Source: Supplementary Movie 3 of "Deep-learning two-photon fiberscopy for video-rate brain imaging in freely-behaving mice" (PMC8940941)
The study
The authors image neurons through a small two-photon fibre probe attached to the mouse's head. They scan fast with few spirals per frame, then process the images with a trained neural network (DNN-2), which is meant to denoise them and fill in unsampled pixels.

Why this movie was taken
To try DNN-2 on recordings from a freely behaving mouse; the network was trained on head-fixed recordings from other mice. Camk2-cre mice received a Cre-dependent virus for the calcium sensor GCaMP6m in the forelimb area of the right motor cortex; sensor fluorescence reports calcium in neurons (cell bodies and their processes). Left: overhead camera view of the mouse in its enclosure, synchronised with imaging. Middle: raw two-photon images. Right: the same images after DNN-2. Colour appears to show intensity, from dark blue (low) to yellow (high). Acquired at about 26 frames per second, 64 spirals per frame, played 10x faster; clock in seconds at lower left. Scale bar 20 µm. In the last frame the left and middle panels and the clock are blank.

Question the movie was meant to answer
How do the raw and processed images compare, and what does neuronal calcium do over time while the mouse behaves freely?

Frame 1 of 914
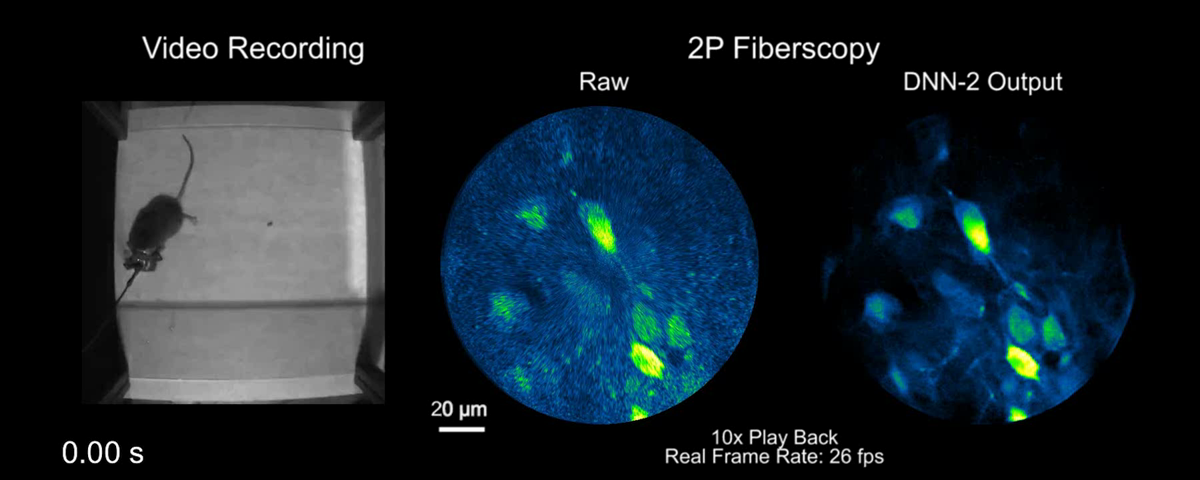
The neurons here are probably mostly excitatory pyramidal cells of the right forelimb motor cortex, since Camk2-cre restricts GCaMP6m largely to that class. Their outputs help drive mainly the left forelimb. When such a cell fires, voltage-gated channels admit calcium, which binds the sensor and brightens it. In other work, GCaMP6m rises within a few hundred milliseconds and decays over about a second, so the signal is a smoothed trace of spiking. The probe rides on the head, letting the experiment ask which cells become active, and when, as the animal moves unrestrained.

At time zero the mouse stands beside the enclosure wall with the fibre trailing from its head; one still cannot say whether it is walking. Roughly ten somata are visible at very uneven levels. An elongated soma and another in a cluster below it are brightest, while several neighbours are dim. The elongated cell has thin processes at both poles, probably dendrites, clearer after DNN-2 but partly visible in the raw image. The same main cells appear in both images, so the network did not invent them. Bright cells may be firing, or may simply hold more sensor or higher resting calcium; only changes over time will tell.

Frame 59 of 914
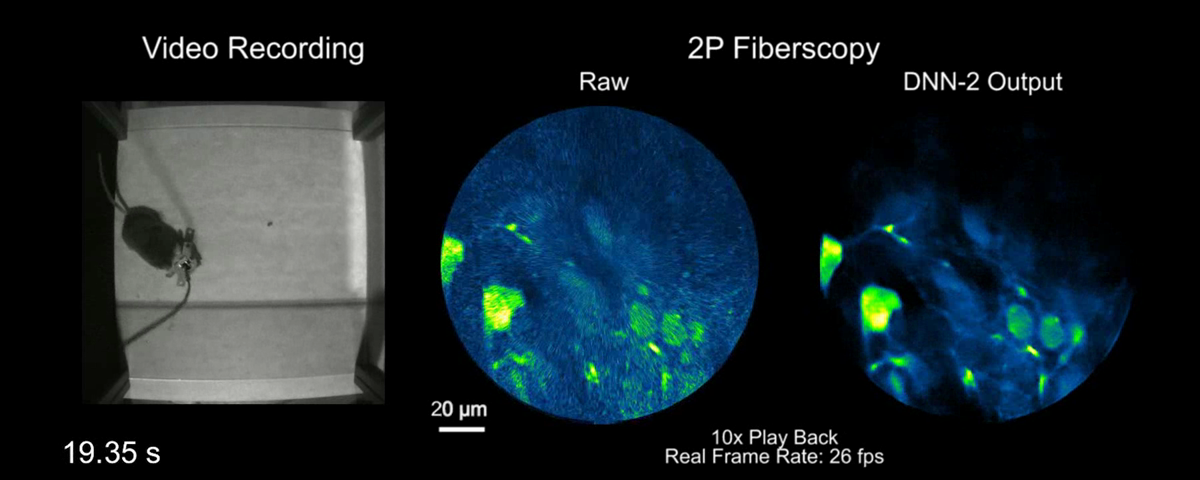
Activity in this patch passes from one small set of neurons to another. The elongated soma fades over the first nine seconds or so and stays dim, so its opening brightness was probably largely a calcium load being cleared as firing fell, not just abundant sensor. That is slow for GCaMP6m, so tapering spiking or a slight focus change may contribute; the brightest cluster soma also fades and is then lost from view, with a thin process near its place, which favours some focus change.

Around 9 s a curved process beside the cluster brightens, then fades to beads by 13 s as another segment lights up. These are probably dendrites, active locally or invaded by spikes from cells outside the plane.

Between 16 and 19 s the mouse turns away from the wall, and two previously dim somata brighten strongly, one with a process: the cell at the edge of the field by 18 s, the large one beside it by 19.4 s. They may join the turning command or its sensory feedback, but the edge cell had also brightened weakly near 4 s with the mouse still, so one coincidence cannot show which. The raw images confirm these signals.

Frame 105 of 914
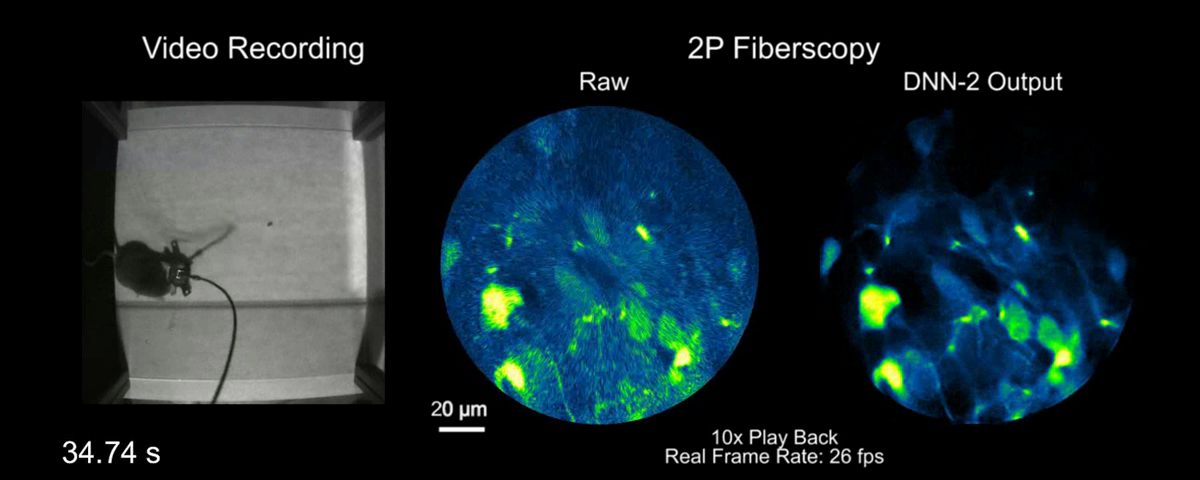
The patch now holds some neurons in a prolonged high-calcium state while recruiting others one after another. The large soma brightened during the turn sits at the top of the display range from about 20 to 28 s, dims, then steps up again near 34 s and is still bright at 34.7 s, whereas its partner at the edge slowly fades. Since GCaMP6m clears within a second or so of isolated spikes, the long plateau and second rise suggest repeated firing, though slow clearance of a large calcium load could prolong both. Its link to the turn therefore looks weaker than I suggested.

Between 26.7 and 28.1 s a bright, irregular structure appears beside the two oval cluster somata and stays lit, as the mouse reorients by the wall. Dimmer somata also emerge near the field's margin, one with a process. By 34.7 s, with the head pointing into the arena, another soma has brightened within about 1.5 s and a branching process is lit, as expected of new spiking. Steady central somata argue against a large focus shift, though a small one remains possible. The raw images show the main changes too.

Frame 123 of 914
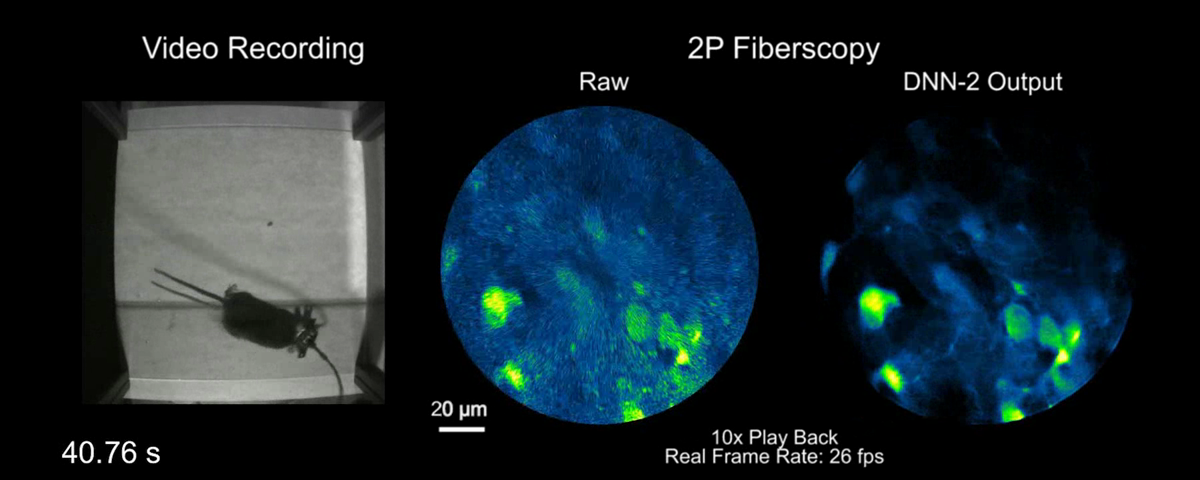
Sustained and brief activity now separate more clearly: some somata lose calcium only gradually, while thin processes clear theirs within seconds. The mouse walks off the wall, pauses from about 36.1 to 37.4 s, then turns right. Through all of this the large persistent soma fades, with small fluctuations, and is clearly dimmer by 40.8 s; the soma recruited near 34 s dims more slowly, and the two oval cluster somata change little. No soma in the patch steps up with the turn, which further weakens a simple link to turning and fits tapering firing or slow clearance of a large load. The branching process breaks into beads by 36.8 s and is largely gone by 38.7 s, so the load in that dendrite or axon was probably transient. A small, compact bright structure higher in the field fades more gradually.

At 40.8 s a bright cap appears at the field's lower margin in both images as the head swings back. The tissue slides by just under 1 µm at the same moment, so a cell lying at the edge has probably been moved into view, and this need not be a spike burst. Dimmer somata elsewhere also change visibility.

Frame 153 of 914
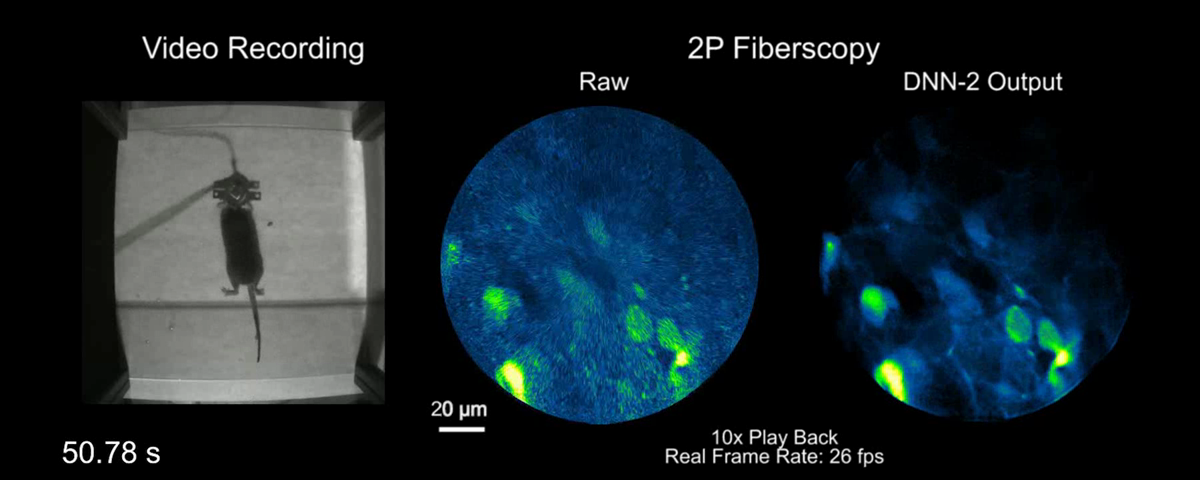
Activity strengthens in cells already engaged, mostly before the mouse moves off. While it stays near the wall with small head movements, the soma recruited near 34 s, below the long-lit one, dims until about 42 s, then steps up at 42.8 s, reaches the top of the display range by 45.5 s and remains the brightest cell at 50.8 s, suggesting a further burst or repeated spiking. The irregular structure beside the oval somata swells in brightness within about a second of this, so the two may share input, then slowly subsides. A thin process by the central somata lights up around 44 to 45.5 s and fades by 47.5 s, probably a brief dendritic or axonal calcium event.

The bright cap at the lower margin is gone within 0.7 s and returns only weakly near 43 and 47 s, as expected if small sideways shifts move an edge cell in and out of view. The long-lit soma keeps fading, in raw images too, so tapering firing now seems likelier than permanently high resting calcium.

The leftward turn, between 47.5 and 49.5 s, and the walk that follows recruit no obvious ensemble; only a soma at the opposite edge from the oval pair brightens at the end. Slight defocus remains possible, though the oval somata stay sharp.

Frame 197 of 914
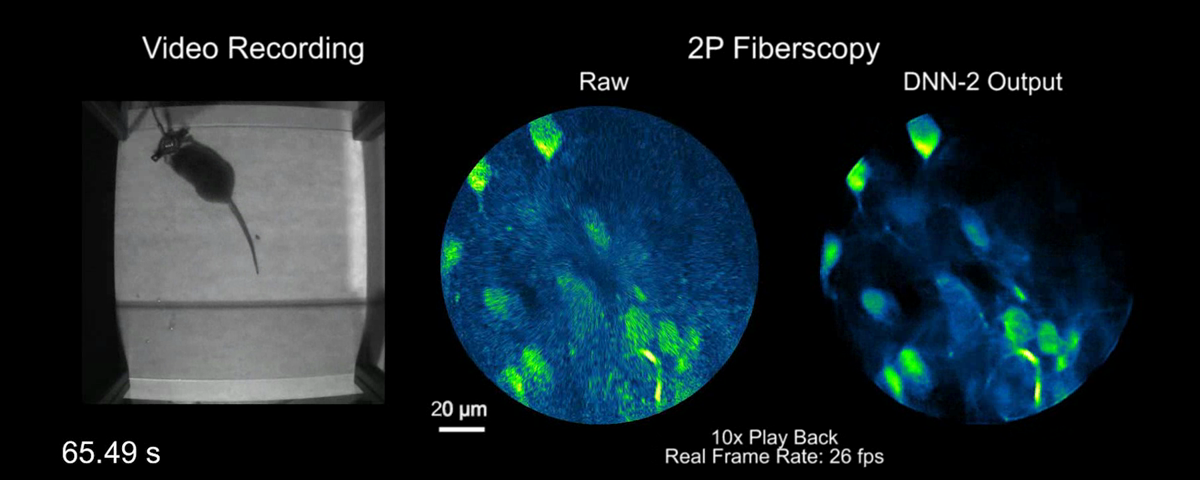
Calcium activity keeps moving between neurons, and its timing only loosely matches behaviour. The edge soma that began brightening at the end of the walk is strongest at about 53.5 s, when the mouse's body looks shortened, perhaps hunched or partly reared. By 56 s the mouse is near the corner; the upper central soma, a long thin process and a sliver at the opposite edge are brighter. All fade within seconds while a patch at the lower margin peaks near 58 s, so brief bursts continue with the animal nearly still.

Between 60 and 63 s the head swings along the wall, and two almost silent somata at the upper margin light up, their processes faintly visible. They stay bright after it swings back, so sustained firing is plausible, but not a direction-specific link.

By 65.5 s a hooked process below the oval somata is intensely bright, probably a calcium-loaded dendrite. The long-active lower soma dims as its neighbour brightens. Raw images confirm these changes, and the steady oval pair argues against large defocus.

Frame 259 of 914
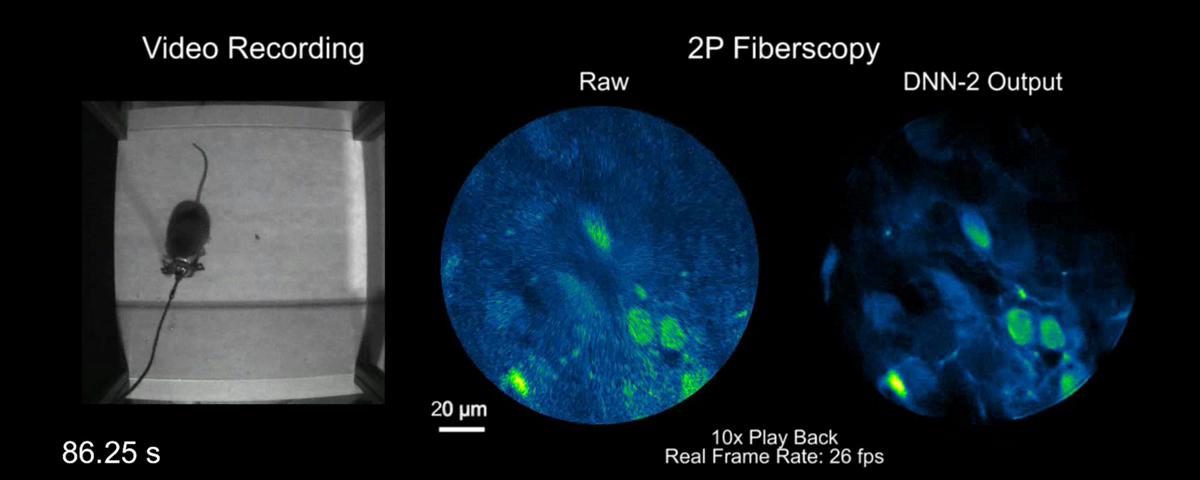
Activity thins out across the patch, then returns as bursts in a few cells while the mouse barely moves. As the mouse leaves the corner and turns along the wall, the two upper-margin somata dim by 68.8 s and are faint by 72 s, so their sustained firing probably ends. The hooked process breaks into bright segments, and the irregular structure beside the oval pair shrinks to scattered spots, consistent with calcium clearing from dendrites or axons. A slender process near the lower margin flares briefly around 72 s.

The mouse stays almost in place from about 76 to 83 s. A soma at the margin beyond the oval pair brightens sharply with its process near 79 s, suggesting a spike burst. By 82.9 s it has dimmed, while the upper central soma and the previously long-active lower soma brighten, weakening any simple coupling to locomotion. Both remain lit at 86.3 s, after the mouse has turned and moved away. Raw images agree, and the steady oval pair argues against a large focus shift.

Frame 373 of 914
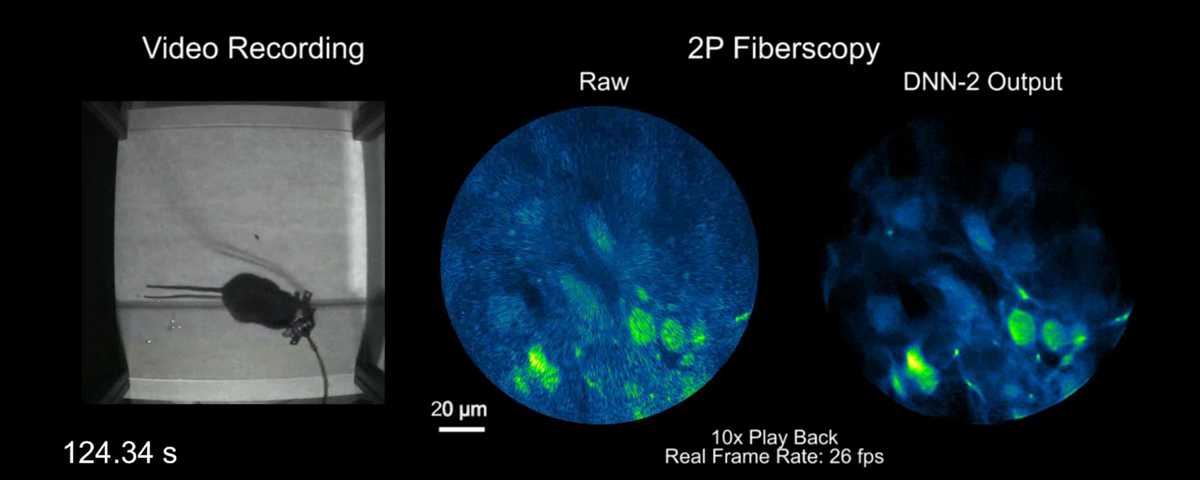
Activity shifts from somata into fine processes, then returns to cell bodies as the mouse moves off. By 92.3 s the lower-margin and upper central somata have dimmed, consistent with reduced firing, while a thin beaded process crossing near the upper central cell lights up. With the mouse turned at the wall at 98.9 s, a process touching one oval soma and another near the lower margin brighten; the irregular structure beside the pair brightens by 105.6 s.

The mouse's posture barely changes between 105.6 and 111.6 s, yet scattered spots and thin segments appear across the patch and are mostly gone by 117.6 s. Their spread suggests several dendrites or axons loading calcium together, perhaps from shared input, though a small focus shift could also reveal them. A curved process beside the upper central soma outlasts the rest.

Between 121.7 and 122.3 s, after the mouse has turned and begun to walk out, a large soma beside the dim lower-margin cell steps from dim to intensely bright in both images, probably from a new spike burst, and it is already fading at 124.3 s. Its link to walking remains a single coincidence.

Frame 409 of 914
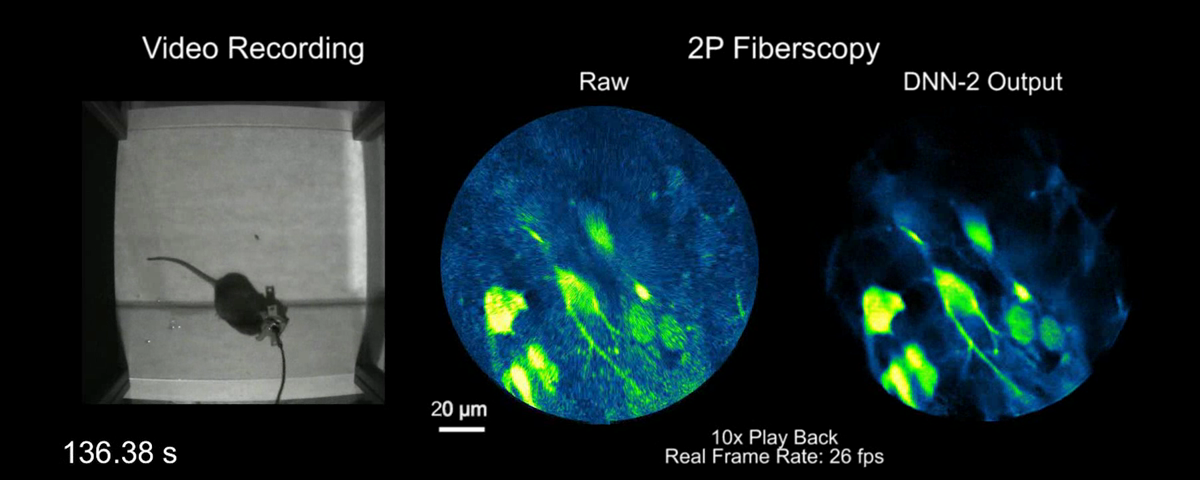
The patch moves from activity in a few cells to recruiting several neurons within about four seconds, while the mouse has almost stopped. During the walk to the wall and the turn back (126 to 130 s), the large soma's first calcium load fades, and the cell fires again in a single step at 128.4 s as the mouse reaches the wall; a lower-margin soma shows only briefly just before. Both bursts of the large soma came during walking, but it stayed dim on earlier walks and remains bright once the mouse settles, so it does not simply code walking.

By 132.4 s its neighbour fires up too. By 134.4 s the upper central soma and crossing processes below the lower central soma are bright, while that soma is still dim. Two seconds later the soma is intensely lit and continuous with one long process, while a crossing branch has faded. Its dendrite may have loaded calcium before the soma spiked, perhaps from strong synaptic input, although overlapping fibres from other cells could contribute. The large soma near the side edge that was long-lit early in the recording lights up by 135.7 s, with no visible change in posture.

Such near-synchrony suggests shared input, possibly preparing movement. Raw images agree, and the steady oval pair argues against a large focus shift.

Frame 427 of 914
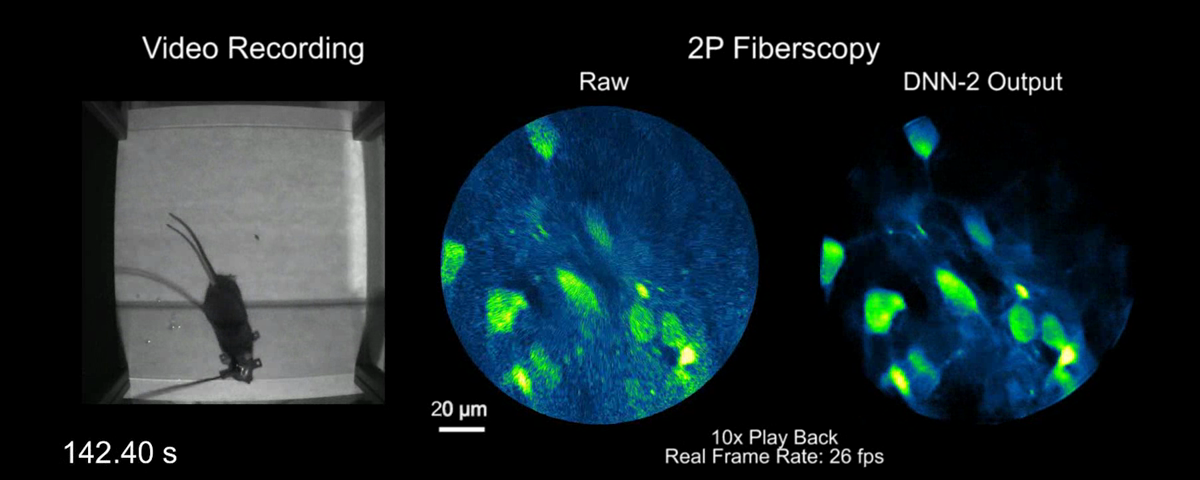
Recruitment passes to new neurons during a quick left turn and swing back. Between 136.4 and 137.7 s the mouse turns, and by then a soma at the upper margin, one at the side edge and a patch beside the oval pair are just appearing. All are bright by 138.4 s, in raw images too, as expected of new spiking; this timing fits sensory feedback or turn-related drive, and cannot show they initiate the turn. The upper cell may be one of the two recruited during the head swing at 60 to 63 s, and again stays lit after the head returns.

The earlier ensemble partly disengages. The upper central soma dims by 138.4 s, and the lower central soma loses its long process by about 142 s while staying bright. Thin dendrites generally clear calcium faster than somata, so firing may be tapering. The movement predicted earlier did follow, but one sequence cannot establish preparation. The oval pair keeps its position, arguing against a large focus shift.

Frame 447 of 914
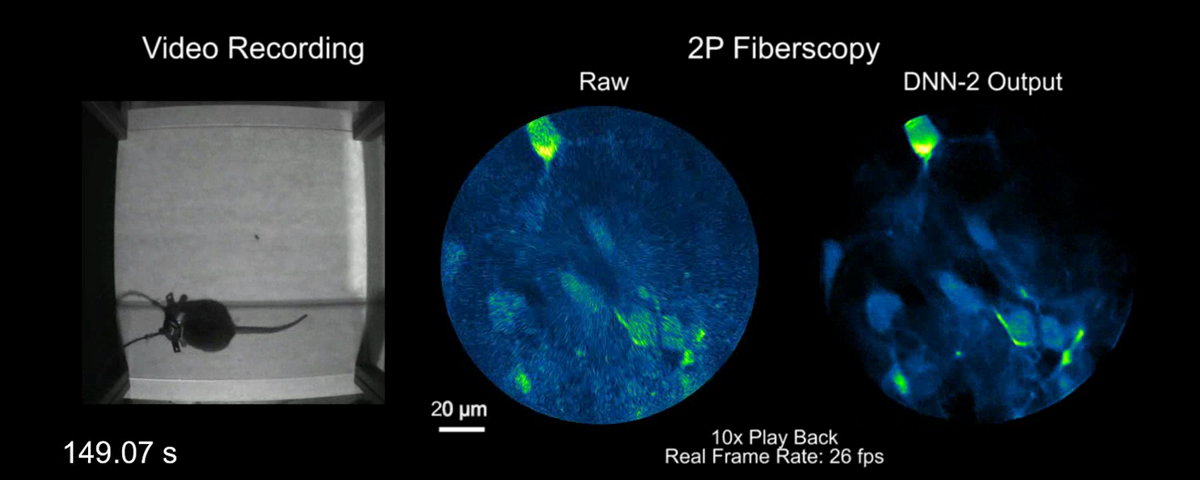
The ensemble lit before the turn winds down while the upper-margin neuron switches off and fires again. As the mouse turns right and walks to the side wall, that soma fades by about 145.8 s, so its activity after the head swing was not sustained, as I implied. It is still dim at 147.1 s but strong by 148.4 s, as the head swings back, with its descending process clearer by 149.1 s. The raw image confirms this, which suggests a fresh spike burst. Both recruitments accompany head movement, but its silence during the first right turn argues against a simple turning code.

The lower central, side-edge and large lower somata fade only gradually until 148.4 s, consistent with tapering firing. Then they dim together within 0.7 s, as the mouse's body rounds up and a sharp process appears against an oval soma. The oval pair loses nearly half its displayed signal in the same step, so an axial focus shift probably explains most of this drop, and not a sudden end to firing. That new process may be a calcium-loaded dendrite or simply one newly in focus. The upper-margin cell had brightened before the drop, so the shift does not account for its burst.

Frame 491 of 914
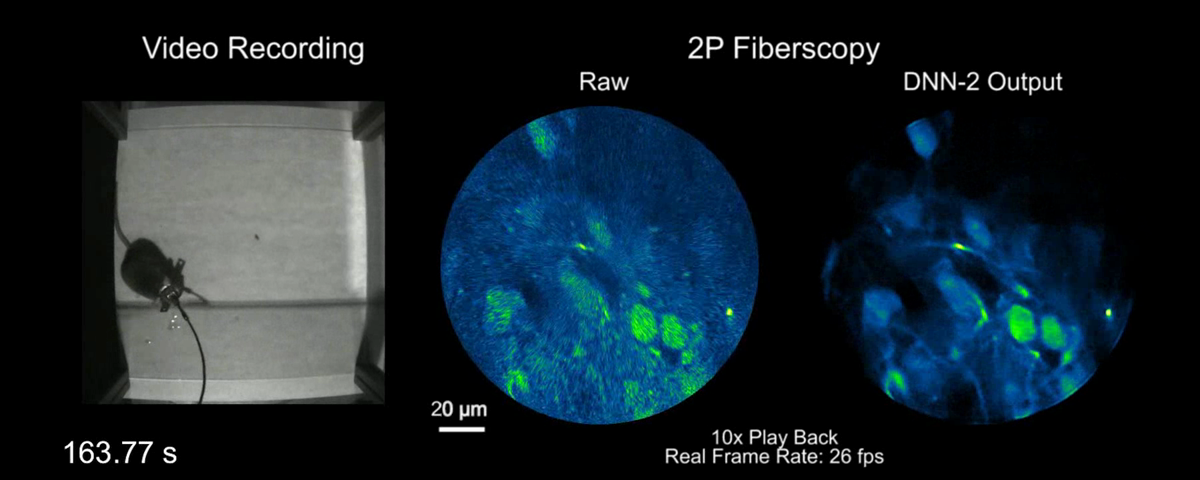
The upper-margin neuron keeps a high calcium level through and beyond a turn, while thin processes come into view together. That soma stays bright as the mouse turns right and walks off the wall, then while it pauses from 153.8 to 156.4 s, and dims mainly between 159 and 162 s. Outlasting the sensor's decay by many seconds suggests renewed spiking, and its activity at rest further weakens a head-movement code.

During the pause, thin segments brighten across the patch, and a soma below the upper-margin cell appears faintly. Most fade by 159 s, after the mouse has turned back to the wall. This resembles the scattered activity near 111 s in a nearly still animal, but then the somata held steady; now the oval pair and other resting somata are still below their earlier level and recover only by about 157 s. A changed focal plane therefore explains these segments at least as well as shared dendritic or axonal input.

The oval pair brightens gradually after 152 s in both images, mostly as focus recovers. The large soma near the side edge brightens weakly near 162 s and stays slightly raised, suggesting a little firing. As the head turns left, short segments flare beside the central somata.

